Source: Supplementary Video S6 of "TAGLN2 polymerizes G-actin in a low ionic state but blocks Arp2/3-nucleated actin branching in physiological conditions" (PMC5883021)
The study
The authors mix purified proteins in low-salt or high-salt buffer and follow actin assembly by pyrene fluorescence, sedimentation, electron microscopy and time-lapse fluorescence imaging, to learn how TAGLN2 acts on actin. They also study TAGLN2 in cultured cells and T cells.

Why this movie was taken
It is one of a pair with Arp2/3 complex (2.5 nM) and its activator, the VCA domain (50 nM), in high-salt buffer; this one also contains TAGLN2 (0.4 µM according to the methods), the other does not. There are no cells. The only label is Atto488 on non-muscle actin (0.2 µM), shown in white; TAGLN2, Arp2/3 and VCA are not visible. The coverslip is coated with NEM-myosin II. Single panel with a round field; the printed clock runs from 0 to about 22 min 40 s, with frames about 10 s apart. Scale bar 2 µm. The imaging mode (TIRF or confocal) is not stated for this movie.

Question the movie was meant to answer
How do actin filaments appear, grow and branch over time when TAGLN2 is present together with Arp2/3 and VCA?

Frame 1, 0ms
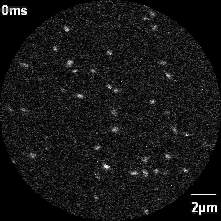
This is actin assembly rebuilt from purified proteins. ATP-actin monomers rarely nucleate on their own because dimers and trimers fall apart quickly; once a nucleus survives, the filament grows mainly at its barbed end. At 0.2 µM, actin sits only slightly above the barbed-end critical concentration known from other work (about 0.1 µM), so growth should be slow, perhaps 0.1-0.2 µm per minute, and new nuclei scarce. VCA brings a monomer to Arp2/3 complex and activates it; the complex then binds the side of an existing filament and starts a daughter at roughly 70°. Branching therefore needs mother filaments first. TAGLN2 binds actin, and the experiment asks whether its presence changes how filaments appear, elongate or branch. NEM-myosin, which binds actin without walking, tethers filaments to the glass.

Assembly is at an early stage: about thirty separate actin structures already sit at the surface, most of them compact spots of roughly 0.3-0.5 µm and a few slightly elongated. They are probably short filaments or seeds formed before recording began, though small aggregates of labelled actin would look the same near the resolution limit. No long filament or branch can be resolved, and the diffuse, grainy background cannot be read as a measure of free monomer. Elongation from these spots would identify them as live filaments.

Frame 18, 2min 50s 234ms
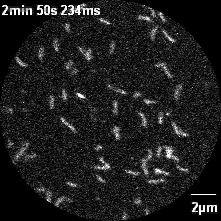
The spots of the opening frame are live seeds: most stretched in place into rods about 1 µm long, a gain of roughly 0.2-0.3 µm per minute, slightly above the earlier estimate. ATP-actin is probably adding mainly at barbed ends, though polarity is unmarked. A few barely lengthened and could be capped, poorly labelled or aggregated.

New filaments also keep joining the surface, raising the count to about 45. Many enter as faint spots and then elongate, fitting fresh nucleation or capture of very short filaments. One left of centre, about 1.5 µm long, appears whole between two frames, too long for that growth rate, so it probably grew in solution before NEM-myosin caught it.

Several bent shapes come from neighbours growing until they meet, including the arc in the lower-right cluster. The V near the bottom centre opened from one bright spot, so it may be an Arp2/3 branch, but its arms meet at about 50°, narrower than the usual 70°, and two filaments sharing a spot remain possible.

In the paired movie without TAGLN2, the same age shows only about nine structures, yet two of them are already bright nodes with short arms. With TAGLN2 there are many separate filaments and no such node.

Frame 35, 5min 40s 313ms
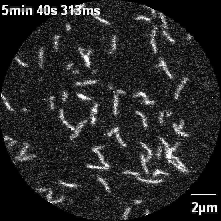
Growth from existing filaments now dominates, and it is mostly one-sided, as expected for barbed-end addition. The upright central rod keeps its lower end fixed while its upper end advances from about 1.1 to 1.9 µm total length, roughly 0.3 µm per minute, so monomer is not yet limiting. Several short filaments stay stalled, probably capped or pinned.

Long filaments also arrive whole: one above the bright central-left rod appears within about 20 seconds, and another lands across the end of the long filament below it. These were probably captured from solution.

Most new junctions are therefore contacts: the central rod grew into its neighbour, and two filaments near the bottom met to form an arc. Two candidates fit Arp2/3 branching better. Both arms of the bottom-centre V lengthen away from a fixed vertex, and a filament above it gains a side arm at its upper end. Each junction lies at a filament end rather than along a mother's side, so two neighbouring seeds remain possible. In the paired movie without TAGLN2, one bright node already fans out at least four growing filaments by this time.

In the lower-right cluster, filaments now lie side by side, more likely by chance than by TAGLN2 crosslinking: in other work TAGLN2 bundled actin only at 16-24 µM (PMC8060441), far above the 0.4 µM here.

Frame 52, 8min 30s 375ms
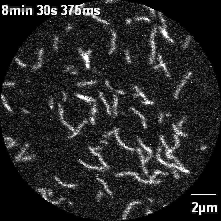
Elongation still drives this interval, at little-diminished rate. One arm of the bottom-centre V lengthens from about 1.7 to 2.5 µm and the curved filament above it from 1.5 to 2.3 µm, both near 0.3 µm per minute, so monomer still exceeds the critical concentration. Their growing tips bend, probably as thermal fluctuations are fixed by successive NEM-myosin attachments. The central upright rod has stalled, perhaps capped or obstructed.

Growth into neighbours is now building a connected mesh, especially at lower right: one filament reaches up to the cluster above it, while another extends leftward, meets a short upright filament and forms an arc. The side-by-side filaments there now diverge at one end, showing no sustained zippering.

New supply continues. A filament about 1.8 µm long lands beside the central rod within 30 seconds, making a false "V", while a spot in the upper field grows into a 1 µm rod.

No daughter emerges from a mother's side. That absence is informative, because over the same minutes in the paired movie without TAGLN2 a side branch sprouts from the flank of a long filament at roughly 80° and grows past 1 µm. Between 2 min 50 s and now, total filament length here rose only about twofold, as in the controls lacking Arp2/3, against at least sixfold in the paired movie. Arp2/3 therefore seems to add few filaments here.

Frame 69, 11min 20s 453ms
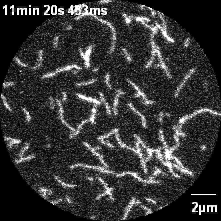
Assembly in solution now shows up as the largest additions. A filament about 3 µm long lands left of the Y-shaped structure within 30 seconds, and in the last 30 seconds an arc of more than 3 µm joins the upper arm of the lower-right cluster. At 0.3 µm per minute these lengths need at least ten minutes, so they probably grew free before NEM-myosin caught them; annealing could also contribute.

Attached filaments still elongate, though unevenly: the lower arm of the bottom-centre V advances about 0.7 µm, near 0.25 µm per minute, while the isolated filament at right manages only about 0.1 µm per minute and several short ones stay stalled. Growing tips close gaps: the left-hand loop closes, and the wavy lower filament comes up to the V's lower arm. The far tip of that arm has also swung sideways as it grew, so it is not fully tethered.

New Y shapes are mostly contacts: near the bottom, a pre-existing spot extends into a filament. One filament now runs past the V's vertex, weakening the branch reading. The lower-right cluster's core brightens, most simply because filaments overlap there.

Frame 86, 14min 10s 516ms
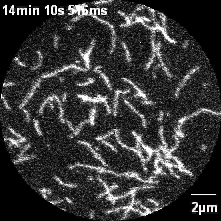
Capture of preassembled actin again adds the most filament here. A segment about 3 µm long appears within 10 seconds, bridging the long filament that landed beside the Y-shaped structure and a short one near the left edge. Another piece later settles onto the top of the left-hand loop and turns it into an arch, and near the bottom several filaments arrive within 30 seconds and link isolated pieces into a mesh. At the measured growth rate these cannot be new tip growth. NEM-myosin probably caught filaments grown in solution, or pulled down loose ends. Meeting end to end could allow annealing, but contact alone does not prove it.

Such group arrivals do not need TAGLN2: in the paired movie without it, a fan of filaments also settles at the field's edge at about 13 min 30 s.

Attached filaments still elongate at about 0.2 µm per minute: several near the centre each gain roughly 0.5 µm, so actin monomer is not exhausted.

Some contacts prove impermanent. By about 12 min the left-hand loop reopens where its right arm met the bright rod, through displacement or breakage, which argues against a stable junction there. The lower-right core now resolves into separate strands, so overlap explains its earlier brightness. No daughter can be followed growing from a mother's side.

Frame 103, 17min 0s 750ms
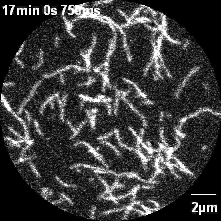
Capture of preassembled filaments still outpaces tip growth, but newcomers now tend to settle along filaments already there. The upper central arc gains almost 3 µm downward within 10 seconds, far faster than any measured tip, and crosses the filament below. A filament about 4 µm long later lands at the left edge.

In the upper right, the fork's stem brightens within 20 seconds and stays bright, splaying into several strands at its lower end. Near the end, the arc thickens and becomes continuous with the short filament beside it, so two filaments probably share a track before diverging.

This lasting alignment shows that filaments can lie together, not what holds them. The control with actin alone, lacking both TAGLN2 and Arp2/3, builds a similarly thick overlapping band by this time, and in other work TAGLN2 bundled actin only at 16-24 µM (PMC8060441), some forty times the amount here. Crowded landing and NEM-myosin capture are therefore the simpler explanation, with TAGLN2 crosslinking possible but unsupported.

Elongation continues: a central filament gains up to about 1 µm, roughly 0.3 µm per minute, and reaches its neighbour. The new forks come from diverging or crossing filaments, so they are not evidence of Arp2/3 branching.

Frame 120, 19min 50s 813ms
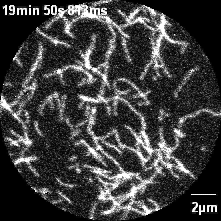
Capture still supplies most new filament, but the network is now also being broken and remodelled. Within the first 30 seconds a filament about 4 µm long joins the lower centre, ending on the long filament below, and one about 3 µm long lands at upper left. Another of at least 3 µm later settles at the left over a short one.

Losses are clearer than before. The long curved filament running from the Y-shaped structure loses its left part within about 30 seconds; this is the segment captured some five minutes earlier. The long lower filament's left end is reduced to scattered pieces by about 18 min 40 s. Breakage or detachment is likelier than depolymerisation, which is slow at ADP-actin ends and which TAGLN2 itself opposes in other work (PMC8060441); light damage may contribute.

Slow growth persists: a right-central filament curls back by roughly 0.6 µm and nearly closes a loop.

Actin brightens where the new diagonal meets the lower filament, and a thick band forms below in the last 30 seconds, both where several filaments have landed. The upper-right stem stays aligned. Accumulated landings can explain these bands, and nothing here reports TAGLN2 crosslinking. No side-born daughter is resolved.

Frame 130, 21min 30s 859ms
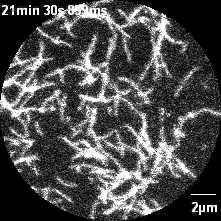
Capture of preassembled actin drives this interval, and filaments now arrive in groups. Within the first 20 seconds a filament lands obliquely in the lower centre, extending about 1.5 µm beyond the older one and forming a thick, bright band with it that persists. Between about 20 min 20 s and 21 min, several filaments up to 4 µm long appear together across the left-hand diagonal, some roughly parallel and others crossing. Such joint arrival suggests they were already linked or entangled in solution, though independent landings remain possible. TAGLN2 is not required for it, since a fan of filaments also landed in the movie without TAGLN2.

In the last 20 seconds another filament, about 3 µm long, links the left edge to the arch beside it, while the lower part of the arch's right leg becomes fragmentary, probably through displacement or breakage.

Tip growth adds little: the isolated filament at right keeps its length, near 3 µm, so it is stalled, perhaps capped. The lower-centre band gains real actin when the new filament lands on it, but the upper-right stem does not: its later brightening matches that of the isolated filament and background as the whole image brightens. No Arp2/3 branch can be followed at the surface.

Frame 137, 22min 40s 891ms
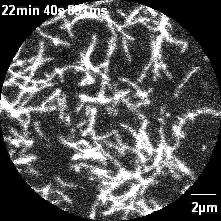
The actin network is now crowded and mostly holds its pattern, with new supply confined largely to the left. There, a filament settles between the parallel diagonals and the neighbouring arch by about 21 min 50 s. Oblique filaments then turn that region into a closed mesh that lasts to the end. Capture from solution or the settling of loose ends is likelier than tip growth, which is too slow.

Elsewhere the filaments keep their places. Strands of the lower-right cluster merge into what looks like a thick curved band, and the upper-right stem looks thicker, but neither gains brightness relative to the isolated right-hand filament. Since the whole image has brightened, these bands are older overlaps seen more strongly rather than bundles still consolidating. Left of centre, faint strands keep changing shape, probably because they are only partly tethered. The isolated filament stays stalled.

Overall, scattered seeds became a mesh through tip growth and capture, without a proven Arp2/3 branch. At the same age without TAGLN2, the paired movie is dominated by a dense hub of radiating filaments. The absence of such hubs here fits TAGLN2 blocking branch formation, which other work also reports (PMC8060441), although each condition is shown in only one field.

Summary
Purified ATP-actin nucleates poorly but elongates readily from surviving seeds, mainly at barbed ends, while NEM-myosin tethers filaments to the glass. At 0 min, about thirty short actin structures were already present. By 2 min 50 s most had become rods about 1 µm long, and the count had reached about 45. Mostly one-sided growth at about 0.2-0.3 µm per minute dominated until about 8 min 30 s, though some filaments stalled. From about 10 min, filaments 3-4 µm long appeared within tens of seconds, far too fast for tip growth, so most were probably assembled in solution and then captured. By 14 min 10 s, contacts and landings had linked isolated filaments into a mesh. From 14 min 20 s, newcomers settled along older filaments, and thick bands persisted at upper right and, later, lower centre. Some long filaments meanwhile broke or detached. By 22 min 40 s, actin formed a crowded mesh with local overlaps; the bands look thicker at the end because the whole image brightens after about 20 min 40 s.

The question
With TAGLN2 present, filaments appear as many separate seeds, grow from their ends and join by contact and capture; side branching is not resolved. The best candidate, the bottom-centre V at 5 min 40 s, opened from one spot, but its arms meet at only about 55° and a filament later ran past its vertex. The paired movie shows that branching would have been visible: with the same Arp2/3 and VCA but no TAGLN2, one node fans out at least four filaments by 5 min 40 s, and a daughter sprouts from a mother's flank soon after. Total filament length between 2 min 50 s and 8 min 30 s rises about twofold here, much as in the controls without Arp2/3, but at least sixfold in the paired movie. The simplest reading is that TAGLN2 suppresses Arp2/3 branching, in line with other work (PMC8060441), rather than lowering the number of filaments. Two cautions remain. Each condition is one field, and the paired movie began with far fewer filaments (about two) whose growing ends advanced nearly twice as fast, about 0.4 µm per minute. Actin alone also grew at about 0.2 µm per minute, so TAGLN2 need not explain the slower growth. The movie does not show TAGLN2 crosslinking: similar bands form without it.

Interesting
First, this movie starts with about thirty structures, the high-salt TAGLN2 movie without Arp2/3 with about twenty, actin alone with about twelve and the paired movie with about two. TAGLN2 can polymerise G-actin at low ionic strength (PMC8060441), so mixing the two before salt is added might create seeds. I am sure of the counts but unsure of the cause, because field choice and the delay before recording also matter. Adding TAGLN2 before or after the salt, with several fields each, would test this.

Second, TAGLN2 binds filaments with a dissociation constant of about 7.4 µM (PMC8060441). At 0.4 µM simple binding would occupy only about 5% of sites, yet branches are scarce. TAGLN2 may bind young filaments more tightly, or interfere with Arp2/3, VCA or monomer delivery. I am moderately confident in the puzzle and unsure of the answer. Titrating TAGLN2 with labelled TAGLN2 and Arp2/3 would separate these.

Third, the isolated right-hand filament lengthened from about 1.9 µm at 5 min 40 s to 3 µm by about 13 min 10 s, slowing before it stopped, although other filaments still grew after 14 min. Its end may be blocked by NEM-myosin, TAGLN2 or light damage. The stall is fairly certain. Varying tether density, light dose and TAGLN2, with labelled barbed ends, would separate these causes.

